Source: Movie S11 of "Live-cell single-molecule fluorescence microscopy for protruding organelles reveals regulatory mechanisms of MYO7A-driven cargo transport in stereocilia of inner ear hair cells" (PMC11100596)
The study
The authors use a dual-view light-sheet microscope (diSPIM) to follow single myosin molecules in stereocilia, the F-actin-based protrusions of hair cells, in live explants of mouse vestibular sensory epithelia, and compare motors given different scaffolds.

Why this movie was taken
It is the MYO10 comparison for MYO7A in the F-actin tethering experiment. A P2 vestibular hair cell co-expresses HaloTag-MYO10-MD-FKBP (bovine MYO10 lacking the tail and coiled coil) and FRB-PST-EGFP (the F-actin-binding domain of Harmonin b). The drug AP21987 (500 nM) joins FKBP to FRB, linking the C-terminus of the motor to F-actin. Only a sparse subset of HaloTag is labelled, with JFX554 ligand (0.3 nM). The frames are greyscale with fluorescence dark; the EGFP protein is not evident as a separate colour. Magenta circles, if present, are the authors' marks on selected molecules. Single plane, every 100 ms, clock 0.0 to 49.9 s, 37°C. Scale bar 5 µm.

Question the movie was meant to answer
How do individual MYO10 motor molecules behave over time in stereocilia when their C-terminus is tethered to F-actin?

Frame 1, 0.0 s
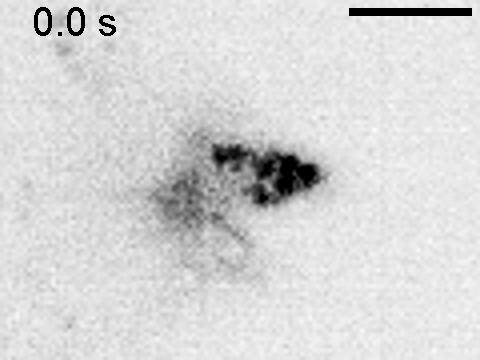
A vestibular hair cell carries a staircase bundle of stereocilia, each a protrusion packed with parallel actin filaments whose barbed ends point to the tip. MYO10 is a barbed-end-directed motor that, in other cells, walks along bundled actin to filopodial tips. Here the truncated motor lacks its coiled coil, so it should not dimerise by itself. AP21987 gives its C-terminus a second hold, by the stated design the Harmonin b actin-binding domain. Such a tether could keep a detached head near the track and allow net travel, as actin binding does for MYO3A (PMC10982375), or could act as a drag. No signal here reports the scaffold. What looks like the same cell, with matching bundle, apex and side process, also appears in what seems to be the paper's drug-free movie of its membrane-anchoring pair (Movie S8), so the partner may instead be a membrane anchor. I therefore call it simply a tether.

The motors are already strongly polarised within the cell. Labelled MYO10 packs densely over nearly 3 µm of the distal bundle and into a separate cluster nearer the cell, so it probably covers shafts as well as tips of different heights, while the presumed cell apex holds only weak, diffuse signal. This suggests tipward transport and retention before filming began, although local trapping could contribute. The drug-free movie also starts with a densely labelled bundle, so this enrichment need not depend on the tether. A thin, faintly decorated process beside the main cluster is probably a stereocilium or other actin protrusion lying in the plane.

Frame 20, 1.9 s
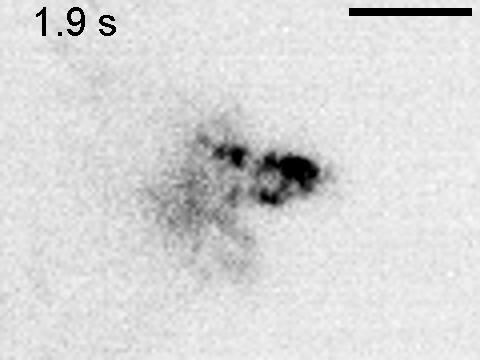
The distal end of the bundle keeps its load of labelled MYO10 while the middle begins to empty. By 1.9 s mid-bundle signal has fallen by nearly a fifth and gaps have opened, leaving a dense distal cluster, a spot along one edge and a separate pair nearer the cell. The distal and cellward clusters have hardly dimmed, although they saturate the display and could hide some loss. Bleaching, departure from actin or departure from the imaging plane could empty the middle, and motors stepping toward the tip would do the same; nothing here separates these.

The remaining spots rearrange within a few tenths of a second, most clearly along the edges of the wedge, so many motors are probably moving or exchanging rather than being locked in place by the tether. Crowding prevents me from following any one of them as a directed run. The spots now emerging across the wedge support labelled motors lying on shafts as well as at tips. The side process stays faintly decorated, with no discrete motor clearly travelling on it.

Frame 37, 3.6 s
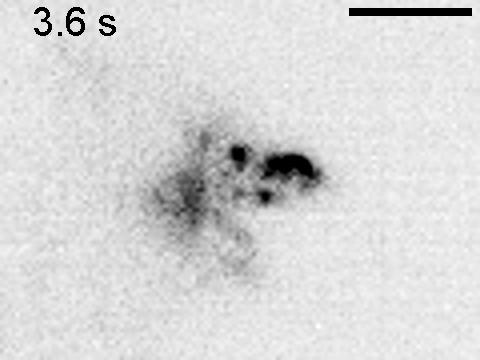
The tethered MYO10 now looks like two populations: motors held at a few fixed sites, and others that shift or turn over between them. The brighter spot of the pair nearer the cell and the large distal cluster both stay in place throughout the 1.7 s, so these are probably stereocilia tips or other sites where motors arriving at barbed ends are retained. The pair's fainter partner lasts until about 3.3 s and is gone at 3.6 s. Bleaching, release from actin or merging with its neighbour could each explain that.

Along the opposite edge of the wedge, the signal repeatedly splits, stretches and condenses, ending as one compact spot, while the middle stays sparse. This fits short movements or exchange on shafts, but no motor makes a clear tipward run. The earlier emphasis on rearrangement therefore applies to this edge more than to the brightest clusters. Signal over the cell apex remains diffuse, as expected if unbound motors diffuse too fast to form spots.

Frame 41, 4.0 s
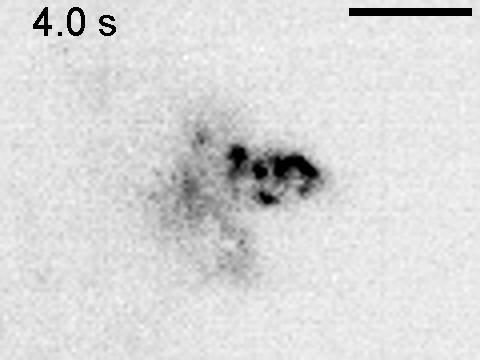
Tethered MYO10 is still exchanging near the stationary clusters. Within 0.4 s, signal appears in the gap between the distal cluster and the spot nearer the cell. The cellward end of the distal cluster first forms a lobe, which briefly bridges the gap and by 4.0 s is a compact, separate spot. If this is one motor or a small group, it has shifted only about 0.4 µm, toward the cell and so opposite to barbed-end stepping. Short diffusion with rebinding to a shaft, or a new motor binding there, is therefore likelier than a processive run, though crowding hides its identity.

The spot on the opposite edge blurs and weakens at 3.7 s, then recovers as a slightly elongated spot at nearly the same place. This weakens my earlier reading of movement along that edge: motors there may be jittering or exchanging at one site. The apex signal stays diffuse, and no clear tipward run occurs.

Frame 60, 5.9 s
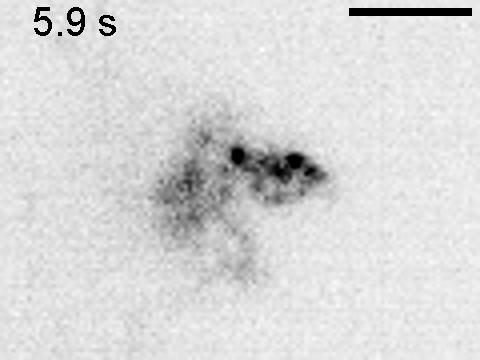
The tethered MYO10 population has thinned enough to show that the distal cluster was several separate motor sites. It breaks into compact spots that are clearest at 5.6 s, and by 5.9 s one dominates. The outermost spot fades sharply in those last 0.3 s without shifting visibly inward, which fits bleaching or release in place better than walking away.

The spot nearer the cell has not moved detectably since 4.0 s, so motors there are firmly held, probably at the tip of a shorter stereocilium or by the tether gripping a shaft. Around it, binding looks brief: the compact spot in the gap is gone by 4.3 s, while a partner beside the held spot is distinct then and reduced to a lobe by 4.6 s. The opposite-edge spot has also dispersed into weak signal by 4.3 s, so my idea of motors jittering at one lasting site there does not hold. No motor makes a clear tipward run.

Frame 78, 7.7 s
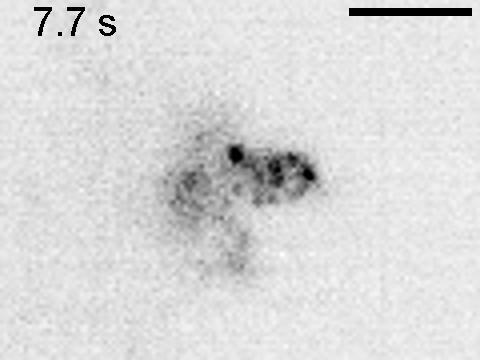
Tethered MYO10 alternates between two distal sites and ends with more signal at the outer one, the side expected of barbed-end stepping. At 6.2 s the dominant spot sits about 0.8 µm short of the outermost site, and by 6.5 s an arc of signal joins the two. The outer site then dims at 6.6-6.7 s while the inner one stays strong, and only at 6.8 s does the outer become the brighter as the inner drops. The inner spot recovers at 7.3 and 7.6 s before fading by 7.7 s, while the outer persists. A fast tipward hop by one or a few motors could contribute, but both sites were already occupied and flicker separately, so binding and release at two sites is the likelier reading.

The outer site is the one that dimmed before 5.9 s, so that dimming did not mark a permanent loss; motors probably exchange there. Along the opposite edge, spots form and disperse within about 0.3 s, consistent with brief binding. The cellward spot remains firmly held.

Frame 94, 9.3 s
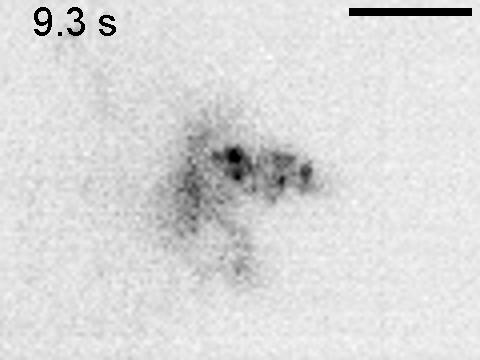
Tethered MYO10 keeps exchanging on the bundle, and the balance swings back toward the cell, so the tipward shift before 7.7 s was probably not the start of sustained transport. The outer site weakens by 8.0 s, when signal is densest in mid-wedge. It then partly refills by 8.5-8.8 s, stretches at 9.0 s and is weak again at 9.3 s. Such refilling needs labelled motors to arrive by stepping or rebinding, or to return to the imaging plane; bleaching can only remove signal.

The cellward spot stays in place but dims at 8.5-8.8 s and recovers by 9.3 s, so my "firmly held" describes the site better than any one motor. A streak beside it at 9.0 s gives way to a compact partner about 0.8 µm away at 9.3 s. The partner lies across the wedge rather than toward its distal end, so local binding, perhaps on a neighbouring stereocilium, is likelier than a tipward run.

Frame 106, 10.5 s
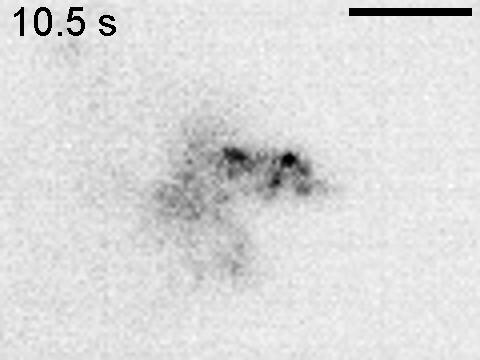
Tethered MYO10 is now captured at a site within the distal cluster and held there. Where only diffuse signal lay at 9.3 s, a spot forms by 9.5 s. It weakens slightly at 9.9 s, then is compact and strong from 10.1 to 10.5 s, staying within about 0.3 µm. It lies roughly 0.9 µm short of the outermost site, so it may be reoccupation of the inner site that faded by 7.7 s. No spot is seen crossing the roughly 2 µm from the cellward site, making local binding or a very short move likelier than a long run.

The cellward population loses its compactness: from 9.7 s signal stretches toward the distal end, and at 10.3 s it forms two spots about 0.7 µm apart, but by 10.5 s it has drawn back to a short streak. This could be a brief tipward excursion or separate motors binding nearby, but not sustained transport. The partner across the wedge fades by about 10 s, fitting brief binding.

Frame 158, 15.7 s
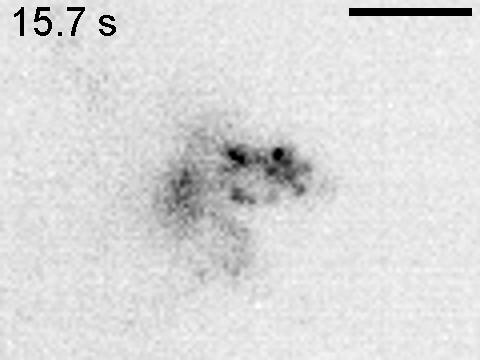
A labelled MYO10 motor now makes the best candidate tipward run so far. The authors mark it in every frame from 13.4 to 15.0 s. It starts on the cellward site and stays within about 0.3 µm until 14.0 s, then advances about 0.6 µm toward the distal cluster by 14.6 s and stops there. That burst, about 1 µm/s, lies within the 0.6-1.4 µm/s reported for MYO10 in filopodia (PMC10982375, PMC5077179), so barbed-end stepping with the tether holding the motor near its track is likely. The move begins inside a bright cluster and the spot dims on the way, so its identity is least certain at either end. The inner distal site was already occupied at 14.0 s, so its strong spot at 15.7 s does not prove arrival.

The inner distal spot I called "held" breaks up by 11.4 s and re-forms later about 0.4 µm nearer the cell, so different motors probably occupy it in turn. Along the opposite edge, a spot recurs near one place from 12.2 to 15.7 s, suggesting repeated capture there. Diffuse signal over the apex is denser at 14.8-15.7 s, perhaps unbound motor, though a focal shift could contribute.

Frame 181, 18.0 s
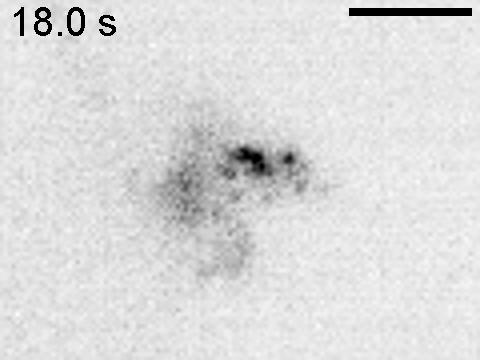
Tethered MYO10 now builds up on the middle of the bundle, just distal to the long-lived cellward site. That site is still dense at 16.8 s. By 17.2 s a streak runs from it toward the distal cluster, and by 17.6 s the brightest signal lies about 0.7 µm further tipward. A short group advance along actin could explain this, but a spot already present at the distal end of the streak makes local recruitment and merging equally plausible. The build-up needs labelled motors to arrive or return to the imaging plane. It stays mid-bundle at 18.0 s, so no sustained run follows.

The inner distal spot disperses by 16.1 s, and another becomes compact by 17.6 s about 0.5 µm further out, lasting to 18.0 s. A tipward shift is possible, but the intervening scatter breaks its identity. On the opposite edge, a brief row of spots at 16.1 s largely fades by 16.8 s, so capture there is transient.

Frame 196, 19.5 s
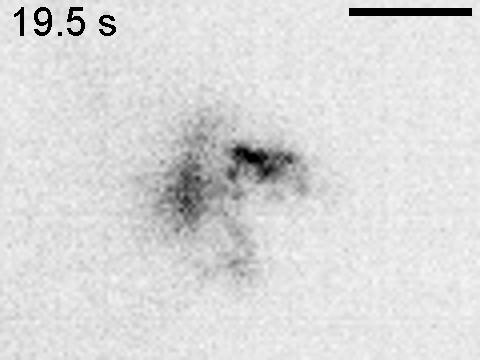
Tethered MYO10 is now mostly being held rather than carried. The mid-bundle build-up resolves by 18.5 s into a dominant spot that stays within about 0.2 µm until 19.5 s. Its brightness suggests several labelled motors, probably gripping actin through their heads while the tether keeps them close, though a stereocilium tip there could also retain them.

The best candidate for stepping is a shoulder on its distal side. This stretches tipward at 18.2 s and is a separate spot about 0.45 µm further out by 18.5 s. That is roughly 0.9 µm/s, compatible with a short MYO10 run, but it then stalls and blurs by 19.5 s, so binding at a nearby site remains possible. The inner distal spot fades almost in place, fitting bleaching or release.

At the cellward end of the opposite edge, a motor or small group is captured near one point, most compact at 18.8-19.0 s and weak by 19.2 s. Apex signal is denser but still diffuse, so it does not reveal bound motors entering the bundle.

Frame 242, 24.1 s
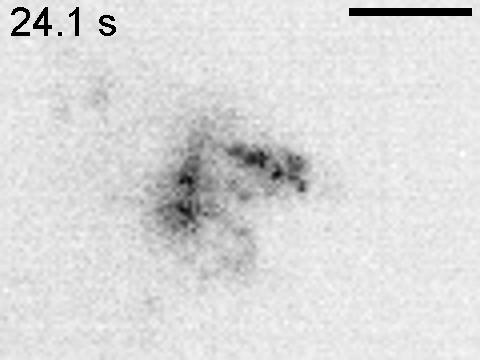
Tethered MYO10 is mainly being retained at preferred sites. The dominant mid-bundle spot stays within about 0.4 µm throughout the 4.6 s, edging tipward, although it dims at 21.5 s and refills by 22.0 s. Its cellward neighbour fades by 20.3 s, and it is itself weaker at 24.1 s. The tether probably helps hold motors there, but retention at a stereocilium tip would look the same, and the refilling suggests that motors are replaced.

Toward the distal end, a spot re-forms near one place, weak at 21.0 s and strong by 23.3 s. The outermost site then becomes compact by 24.1 s, where faint signal already sat. With no spot seen travelling out to either, local capture is likelier than tipward delivery.

On the opposite edge, motors repeatedly bind near two points, most clearly at 21.8-22.6 s, strengthening the case for recurrent binding sites. Over the apex, one focus that has been faintly present since the start strengthens from about 20 s, and a second is seen by 24.1 s. The first may mark motors on cortical actin or a short protrusion.

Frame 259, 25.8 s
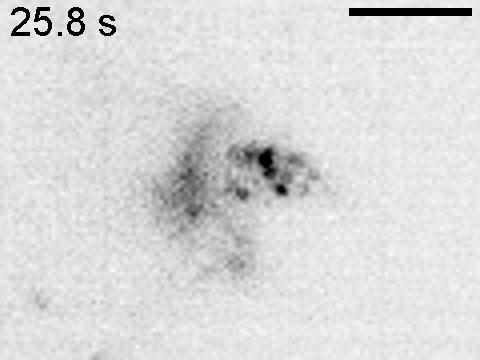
Tethered MYO10 concentrates at one mid-bundle site while its binding elsewhere stays brief. The dominant spot, weaker at 24.1 s, becomes compact by 24.4 s and stays strong to 25.8 s. Because bleaching cannot raise the signal, labelled motors probably joined it, although refocusing could contribute. The spot has crept about 0.6 µm tipward since 18.5 s, near 0.1 µm/s and well below MYO10's reported stepping speed. The apex and side process have shifted much less, so tissue drift does not explain it. Slow advance against the tether is possible, but turnover within a cluster, with motors joining on its distal side, would look the same.

Three distal spots are distinct at 24.4 s and dispersed by 24.7 s. Faint signal then lies up to 0.9 µm beyond the outermost of them by 25.0 s, so that site may not be the tip. This could be a tipward escape, but it is too dim to link to any one motor.

On the opposite edge, motors recur at the cellward point, and a new spot compacts by 25.8 s without a visible approach, favouring local capture. One apex focus persists at the same place, so some motor is probably held there.

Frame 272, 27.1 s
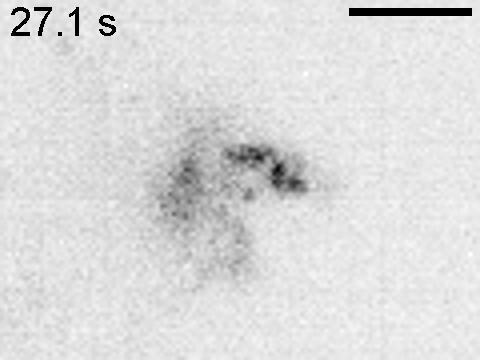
Tethered MYO10 loses its hold on the dominant mid-bundle site. The spot there is smaller by 26.0 s, and by 26.4 s it has given way to a row of weaker spots reaching back toward the cell. A loss this quick in a multi-motor cluster could come from bleaching, release from actin or dispersal along the filaments. The lasting spot was therefore a stable site with changing occupants, not a permanently clamped group.

Motors bind instead at a neighbouring site about 0.5 µm away, which is distinct by 26.0 s and stays put to 27.1 s. The opposite-edge spot also holds its place until about 26.7 s. Its signal then stretches tipward at 26.9 s and lies roughly 0.6 µm further out by 27.1 s. About 1.5 µm/s is close to the 1.4 µm/s reported for smooth runs of full-length MYO10 in filopodia (PMC5077179), so a short run is possible, but the intermediate signal is only a stretch, and fresh binding is at least as likely. The cellward point on that edge disperses and is recaptured by 26.7 s, again briefly.

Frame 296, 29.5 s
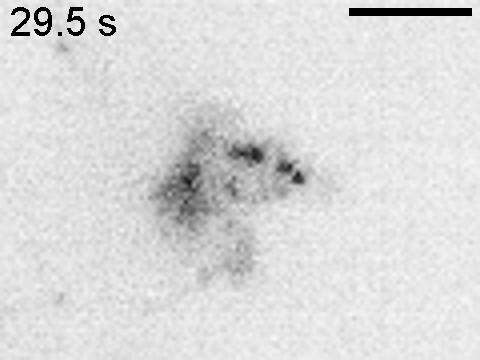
Tethered MYO10 ends the interval gathered at two distal sites and one mid-bundle site, more by changing occupancy than by visible transport. The inner distal spot stays within about 0.2 µm until 28.3 s, while the outer site, bright at 27.1 s, weakens by 27.5 s. By 28.7 s the inner signal has stretched into a streak and the outer site is compact again, remaining strong to 29.5 s. Motors crossing the 0.9 µm between them would need about 2 µm/s, and faint outer signal was already there, so local recapture is likelier. The weaker inner spot re-forms about 0.4 µm tipward by 29.1 s, where a short step remains possible.

The mid-bundle row condenses near one place, and a clear gap separates it from the distal pair at 29.5 s, with no motor visibly crossing. On its cellward side, a small spot holds from 27.9 to 28.7 s and then disappears, fitting brief binding. Motors also return near the opposite edge's cellward point. The apex signal is denser at 29.5 s, perhaps unbound motor or a focal shift.

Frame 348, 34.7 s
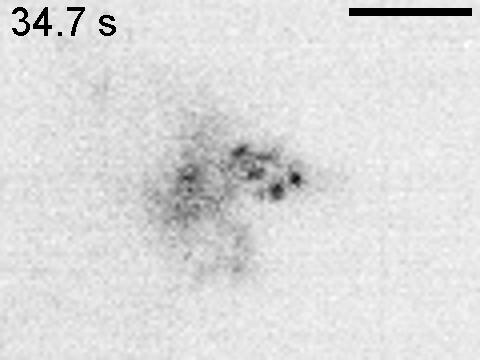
Tethered MYO10 is now held for seconds at a few sites, with little net travel. The outermost site stays within about 0.1 µm for the whole 5.2 s, dimming at 31.2 s and recovering by 31.6 s. This is retention at one place, probably a stereocilium tip or a motor held near its filament by the tether, with either occupants exchanging or focus shifting slightly. Its inner neighbour is gone by 30.4 s, probably by bleaching or release.

On the opposite edge, about 1 µm short of the outermost site, motors gather from a weak streak at 30.4 s into a compact spot by 30.8 s. It persists near there to 34.7 s, stretching briefly toward the tip at 33.8 s without advancing, so binding on this edge is not always as brief as I described.

Mid-bundle, one spot stays put from 30.4 s while its partner fades, returns and by 33.0 s lies displaced across the wedge. That is not the path of a tipward run and fits rebinding, perhaps on neighbouring stereocilia. The apex focus stays at one place, weak at 31.2 s and dense again by 31.6 s, so it too behaves like a fixed site whose occupancy or focus fluctuates.

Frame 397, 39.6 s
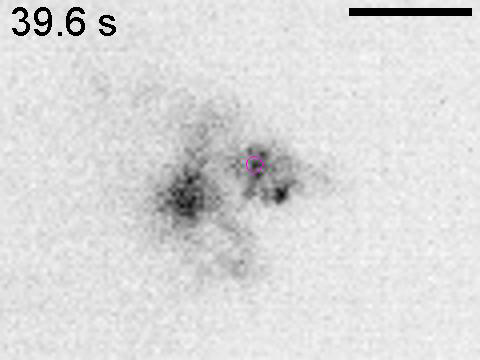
A labelled MYO10 motor makes a second good candidate for a short tipward run. The authors mark one beside the cellward part of the bundle in every frame from 38.2 s, and by 39.6 s the mark lies about 0.7 µm further toward the distal end. It barely moves until 38.4 s, covers about 0.5 µm between 38.5 and 39.1 s at roughly 0.8 µm/s, then slows. This resembles the run marked at 13.4-15.0 s, which also paused first. Two similar tipward moves, followed frame by frame, make barbed-end stepping more plausible, with the tether probably keeping the head near its track, but dense signal around the spot still leaves diffusion or rebinding possible.

Other motors are retained. The opposite-edge site stays within about 0.4 µm throughout, despite weakening at 35.5 s and briefly splitting at 36.3 s, so it is lasting but probably changes occupants. The outermost site loses its strong spot by 35.5 s and does not regain it, fitting bleaching or release. A strong mid-bundle spot at 37.2 s is gone by 38.0 s, so binding there is brief.

Apex signal becomes clearly denser by 39.6 s, probably from motor arriving there or a focal shift.

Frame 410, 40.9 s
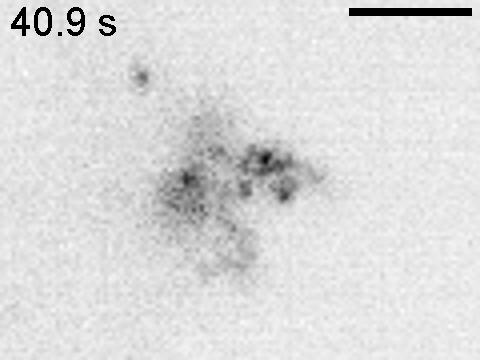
Tethered MYO10 near the marked position may extend its tipward run and then stall, but the link is weak. The authors' marks end at 39.7 s. By 39.9 s the strongest mid-bundle signal lies about 0.3 µm further toward the distal end and 0.2 µm across the wedge. It scatters at 40.0-40.1 s, and from 40.3 to 40.9 s it sits about 0.5 µm beyond the last mark. Several spots are already present there at 39.8 s, so binding or merging explains this at least as well as continued stepping.

Retention continues on the opposite edge, where the lasting site remains within about 0.3 µm while it dims at 40.0 s, recovers, and spreads by 40.7-40.9 s. At its cellward point, motors also stay bound after a brief streak across the wedge at 40.0 s.

Over the apex, the dense signal thins by 40.0 s, but a small focus recurs at one place, perhaps motors gripping cortical actin or a short protrusion. A separate spot appears about 5 µm away and strengthens. Its ringed look suggests something coming into focus, so I would not call it a motor on this bundle.

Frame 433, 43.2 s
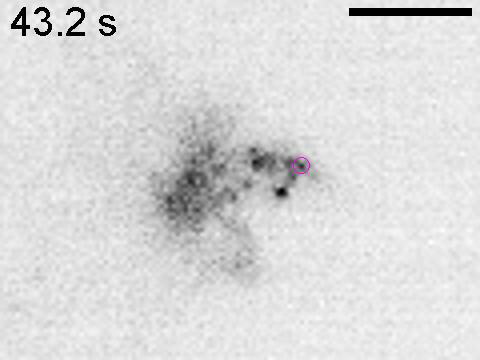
A labelled MYO10 motor now gives the clearest tipward run so far, made of two bouts with a pause between them. The mid-bundle signal holds near one place until 41.3 s. The authors then mark a spot in every frame from 41.6 s. It advances about 0.5 µm by 42.0 s, stays within about 0.1 µm from 42.1 to 42.5 s, advances another 0.5 µm by 42.9 s and almost stops. In all it covers about 1.3 µm in 1.5 s, 0.8 µm/s overall and about 1.3 µm/s within each bout. So many ordered positions favour barbed-end stepping over diffusion, and MYO10 in filopodia likewise alternates directed runs with stalls (PMC5077179). The tether therefore does not prevent net travel and may keep the head near its track. It may not be essential: two runs marked in what seems to be the drug-free movie of the same cell (Movie S8) average 0.9 and 1.4 µm/s.

The spot dims sharply by 42.8 s. One motor may have left a small group, or another bleached, so identity is least certain there. By 43.2 s it is compact again but still short of the faint outermost signal.

Mid-bundle motors remain behind. The opposite-edge site blurs, then sharpens strongly by 43.2 s within about 0.5 µm, consistent with recapture, while its cellward point fades. The remote spot disappears, and apex signal stays diffuse.

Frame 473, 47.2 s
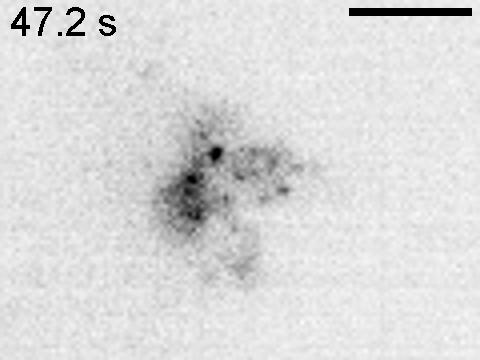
Tethered MYO10 now gathers most strongly at the cellward end of the bundle, over 3 µm from where the marked run ended. Faint signal there at 43.9 s becomes a short streak by 44.5 s, then a compact spot that brightens to 47.2 s. It creeps about 0.4 µm toward the distal end at near 0.14 µm/s while the opposite-edge site holds its position, so whole-bundle drift is an unlikely cause. No spot travels in from the distal bundle, so motors are probably captured locally and retained. Several labelled motors may have accumulated, either advancing slowly together or joining on the distal side.

The marked motor's run ends in a stall: the last mark, at 43.3 s, barely differs from 43.1 s, and the signal disperses by 43.5 s through bleaching, release or defocus. By 43.9 s a spot sits about 0.5 µm to the side, at the outermost site occupied at 28.7-34.7 s, so recapture there is at least as likely as a sideways move. It fades by 45.9 s. The opposite-edge site weakens, blurs by 46.5 s and partly recovers at 47.2 s.

Mid-bundle spots also lose definition, while apex signal becomes denser by 47.2 s. A focal shift or tilt may contribute, so this does not establish motors moving from bundle to apex.

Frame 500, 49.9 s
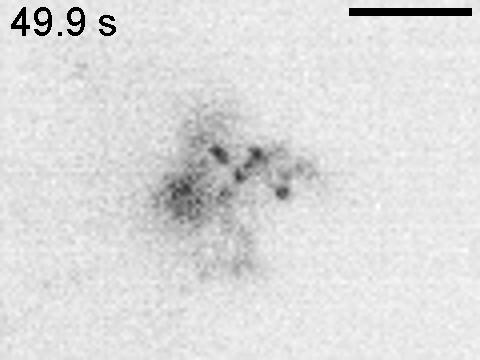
Tethered MYO10 ends the movie being captured and held at preferred sites, with no fast tipward run in this interval. The cellward spot creeps about another 0.3 µm toward the distal end, about 0.65 µm since 44.5 s, and weakens and elongates by 49.9 s. Bleaching or release is therefore probably outpacing recruitment there, or its motors are separating slightly.

Motors re-gather mid-bundle, where signal is scattered at 47.6 s, condenses by 48.6 s and is strongest around 48.8-49.0 s. By 49.9 s it forms two spots about 1.1 µm apart, partly across the wedge, which fits binding on neighbouring stereocilia better than stepping. No spot crosses from the cellward site. The opposite-edge site flickers, faint at 47.6 s, visible again at 47.7 s, and compact within about 0.2 µm at 48.1 and 49.9 s, consistent with recapture, though focus could contribute.

Over the apex, signal surges to its highest level of the movie at about 48.4 s, with a dense core, and falls back within about a second. Labelled motor moving through this plane could cause it, as could a focal shift; no spot leaves it for the bundle.

Overall, tethered MYO10 makes short tipward runs averaging about 0.5-0.8 µm/s with faster bouts, but most visible motors bind, linger or creep slowly and are lost without a resolvable run.

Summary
Truncated MYO10 probably grips stereocilia actin with its motor head, while the drug-coupled partner gives it a second hold that could keep the head near its track. At 0.0 s labelled motors were densely packed in the bundle and biased distally, suggesting earlier tipward transport or retention. The middle began to empty within 2 s, and bundle signal fell to about 60% by 19 s, probably mainly by bleaching. By 7.7 s separate sites were visible, including a cellward site and the outermost one.

Motors then mostly bound, lingered and disappeared, and several sites dimmed and refilled. Two bright groups crept tipward at only about 0.1 µm/s, one mid-bundle at 18.5–25.5 s and one cellward at 44.5–49.5 s. Authors' marks followed faster moves at 13.4–15.0, 38.2–39.7 and 41.6–43.3 s, each with pauses. The last, about 1.3 µm at 0.8 µm/s overall, was the clearest: two bouts near 1.3 µm/s around a pause, ending in a stall. Apex signal was largely diffuse around one recurrent focus and surged at about 48.4 s.

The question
This movie answers the question partly. MYO10 with a tethered C-terminus can move tipward in short, interrupted runs, followed frame by frame in the three marked stretches, at speeds within those reported for MYO10 in filopodia (PMC10982375, PMC5077179). Most visible motors do not run: they are retained at a few sites, as at 29.5–34.7 s, or bind briefly, as around 22 s. Crowding, bleaching and focal changes break identities, so I cannot give run frequency, run length or dwell time, and many spots may hold several motors.

Two cautions apply. First, no signal shows what the motor is tethered to. The bundle, apex and side process match what seems to be the paper's drug-free MYO10 movie (Movie S8), recorded for the membrane-anchoring pair, so this may be the membrane-anchored cell rather than the F-actin-tethered one; conclusions specific to Harmonin b should wait until that is checked. Second, that drug-free movie also starts densely labelled and contains two marked runs averaging 0.9 and 1.4 µm/s, so the tether is not needed for a run. Two runs against three cannot show whether tethering changes their speed or number.

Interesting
1. Motors recur at preferred sites: the outermost site was held at 28.7–34.7 s, lost by 35.5 s and occupied again around 43.9 s within about 0.1 µm. These could be stereocilia tips or places where actin favours capture. I am moderately sure of recurrence, less of its cause. Registering tracks to an actin or tip marker, with sparser labelling, would test this.

2. Two bright groups crept about 0.6 µm tipward over 5–7 s while other structures shifted much less. Motors pulling together against their tethers, or new motors joining on the distal side, could do this. I am fairly sure of the movement, not of its cause. Bleaching half of such a group, or two-colour labelling, would separate the two.

3. Apex signal ended no weaker than it began, while bundle signal fell to less than half and the distal enrichment was not rebuilt. Mobile apical motors may be replenished from an unilluminated pool while bound ones bleach, with few delivered to the bundle. The two signals showed little opposite variation from moment to moment, so simple focal shift is not well supported, but I am unsure. Volumetric imaging at different light doses, with photoactivation at the apex, would test exchange into the bundle.

